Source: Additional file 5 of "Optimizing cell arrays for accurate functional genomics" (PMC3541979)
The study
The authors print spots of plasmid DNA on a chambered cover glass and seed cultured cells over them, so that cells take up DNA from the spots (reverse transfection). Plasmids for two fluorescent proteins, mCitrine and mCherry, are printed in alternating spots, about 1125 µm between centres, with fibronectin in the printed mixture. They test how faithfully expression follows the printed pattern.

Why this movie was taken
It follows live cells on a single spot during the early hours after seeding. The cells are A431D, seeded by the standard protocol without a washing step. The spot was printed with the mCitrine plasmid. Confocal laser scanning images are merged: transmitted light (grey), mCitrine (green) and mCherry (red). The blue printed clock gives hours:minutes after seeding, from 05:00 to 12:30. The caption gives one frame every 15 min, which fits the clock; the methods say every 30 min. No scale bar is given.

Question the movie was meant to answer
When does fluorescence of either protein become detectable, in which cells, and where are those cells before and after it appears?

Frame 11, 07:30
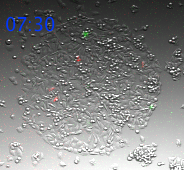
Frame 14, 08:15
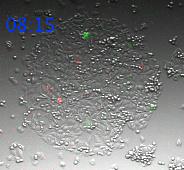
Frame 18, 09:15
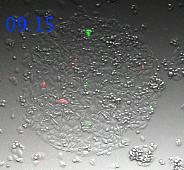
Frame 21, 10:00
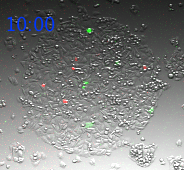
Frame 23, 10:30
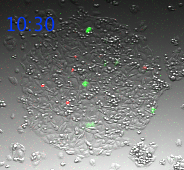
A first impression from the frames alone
Two neighbouring mCherry cells travel in opposite directions while most early mCitrine cells stay put. Seen: the left mCherry cells start close together at about 07:15. The upper one creeps outward toward the left rim and the lower, brighter one moves inward and then stops. Their separation grows to roughly a quarter of the disc's diameter by 12:30. The first two mCitrine sites and the lower-middle one stay within about a cell length of where they began. Not every mCherry cell is mobile, since the right one hardly moves. Inference: a cell can shift its position appreciably on the spot after transfection, even though none is seen leaving. Greater mobility could mark cells that arrived late or adhere weakly, and the divergence could reflect contact repulsion or separating sisters. This matters for attributing a cell to the place where it took up DNA.

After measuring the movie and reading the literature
Two red cells drift apart within one spot
Two neighbouring cells making the "wrong" red protein moved apart inside one printed spot over about five hours, but the five red cells or lobes followed did not as a group move measurably more than the three early green sites, so this is most likely ordinary cell wandering.

What could not be tested comes first. The best control for this finding is how far unlabelled cells move on the same spot. I could not measure it: matching the transmitted-light image failed to recover even the known steps of the red cells. Nor can a cell division be resolved at about 5 µm per pixel.

The motion itself is real, for one pair of cells on one spot. This spot carries the green plasmid, and a few cells make the red protein instead. Two of these appear about one cell length apart. From 07:15 to 12:30 their separation grows from 10 to 35 px, a quarter of the disc and about 180 µm by the Fig 3c bar, at every threshold tried. The upper cell goes about 90 µm towards the left rim, the lower about 55 µm inward before it rounds and stops. Field drift is 0.3 px, and another red cell moves only 1 px. Random turning with the same steps gives 13.5 px on average, though the pair was chosen because it diverged, and the lower cell alone does not exceed a random walk (p=0.066).

The contrast by colour is weaker than it looks. Three of five red cells or lobes move over 10 px and none of seven green sites does, but several green sites appear late. Over the same clock window the red values are 2.0-9.9 px and the green 4.2-6.0 (p=0.66, n=5 and 3). Neither of the two other movies shows a difference, one with only two green tracks. A mobility difference is thus not shown, and not excluded. Late arrival, weak adhesion and repulsion were not observed; the cells keep parting well beyond contact.

Sisterhood is possible. A second red spot resolves into two lobes, and plasmid expression is known to follow mitosis, usually in both daughters (PMC8776997). Against it, the left pair differ 2-7 fold in early brightness, one close pair is not rare by chance (0.09-0.21), and all red sites light up at about the same time.

The most likely account is ordinary variable crawling within the spot. Transfected cells are already known to move on spots (PMC3050818; PMC4365556). The paper prints the frames (Fig 3c) but calls these cells "non-migrating". Two of them did migrate; none was seen leaving, so the paper's conclusion about travel between spots is untouched.

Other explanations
1) The pair are separating sisters (about 30%; can be true together with the main account). For: lobes 4.6 px apart at onset; the top red spot resolves into two lobes at frame 12 with total red 964, 905, 732, 716 in frames 10-13 (a fall of a quarter, so only roughly conserved). Chance of one pair within 6.5 px among five random cells 0.09, of two such pairs 0.001, but of one pair within 10.2 px 0.21; all post hoc, and clumped seeding makes pairs too. PMC8776997 (opened) finds plasmid expression only after mitosis, usually similar in both daughters. Against: the lower left cell is 2-7 times brighter in frames 10-16; all red sites rise at about frames 7-10, so common onset does not discriminate. Needed test, a visible mitosis or nuclear marker, cannot be run at about 5 µm/px.
2) Contact repulsion (about 10%). For: they diverge. Against: separation grows from 15 to 35 px, far beyond contact, with dark cells between. Not directly tested.
3) Foreign-colour cells more mobile because late or weakly attached (about 8%). For: the three largest movers are red. Against: p=0.15 to 0.73 in three comparisons, 2 of 5 red static, no difference in 2 of 2 other movies. Arrival time and adhesion are not seen at all.
4) Drift or channel shift (under 2%): excluded by registration and opposite motion within one channel.
5) Wrong linking or identity switch (about 5%): positions look continuous, largest step 4.3 px, threshold makes no difference.

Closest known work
Nearest opened: PMC3050818, living microarray, reverse-transfected 293T cells tracked for 24 h with spatial movement of cells on one spot displayed. Same: reporter cells move within a spot. Different: no foreign-plasmid cells and no diverging pair in the passages read.
PMC4365556 (opened): migration speed of transfected cells measured on microarray spots; NBT-II lines move more slowly on fibronectin. Same: cells crawl on spots. Different line, siRNA screen.
PMC8776997 (opened): plasmid expression after mitosis, usually in both daughters. Bears on the sister rival; no migration result in the passages read.
PMC3541979 (source, opened): same movie, calls the mCherry cells non-migrating.
PMC4227875 and PMC5702049: abstracts only, not opened.
Left as new: only that two named contaminant cells on this spot, called non-migrating in print, moved about 55 and 90 µm.

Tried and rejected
Dark-cell reference by patch matching and peak linking: failed and failed its positive control, so nothing is claimed about dark cells. Loss of disc texture (correlation 0.05 at 1 h, against 0.22 in cells at lower left) was considered as evidence of dark-cell motion and dropped: the bottom-right clump falls as fast (0.05), and focus, shape change and noise are not separated. Shared onset as proof of sisterhood: rejected. Colour difference in mobility: not significant in 1 of 1 main and 2 of 2 other movies. Published A431 crawling speed: searches gave no value I opened.

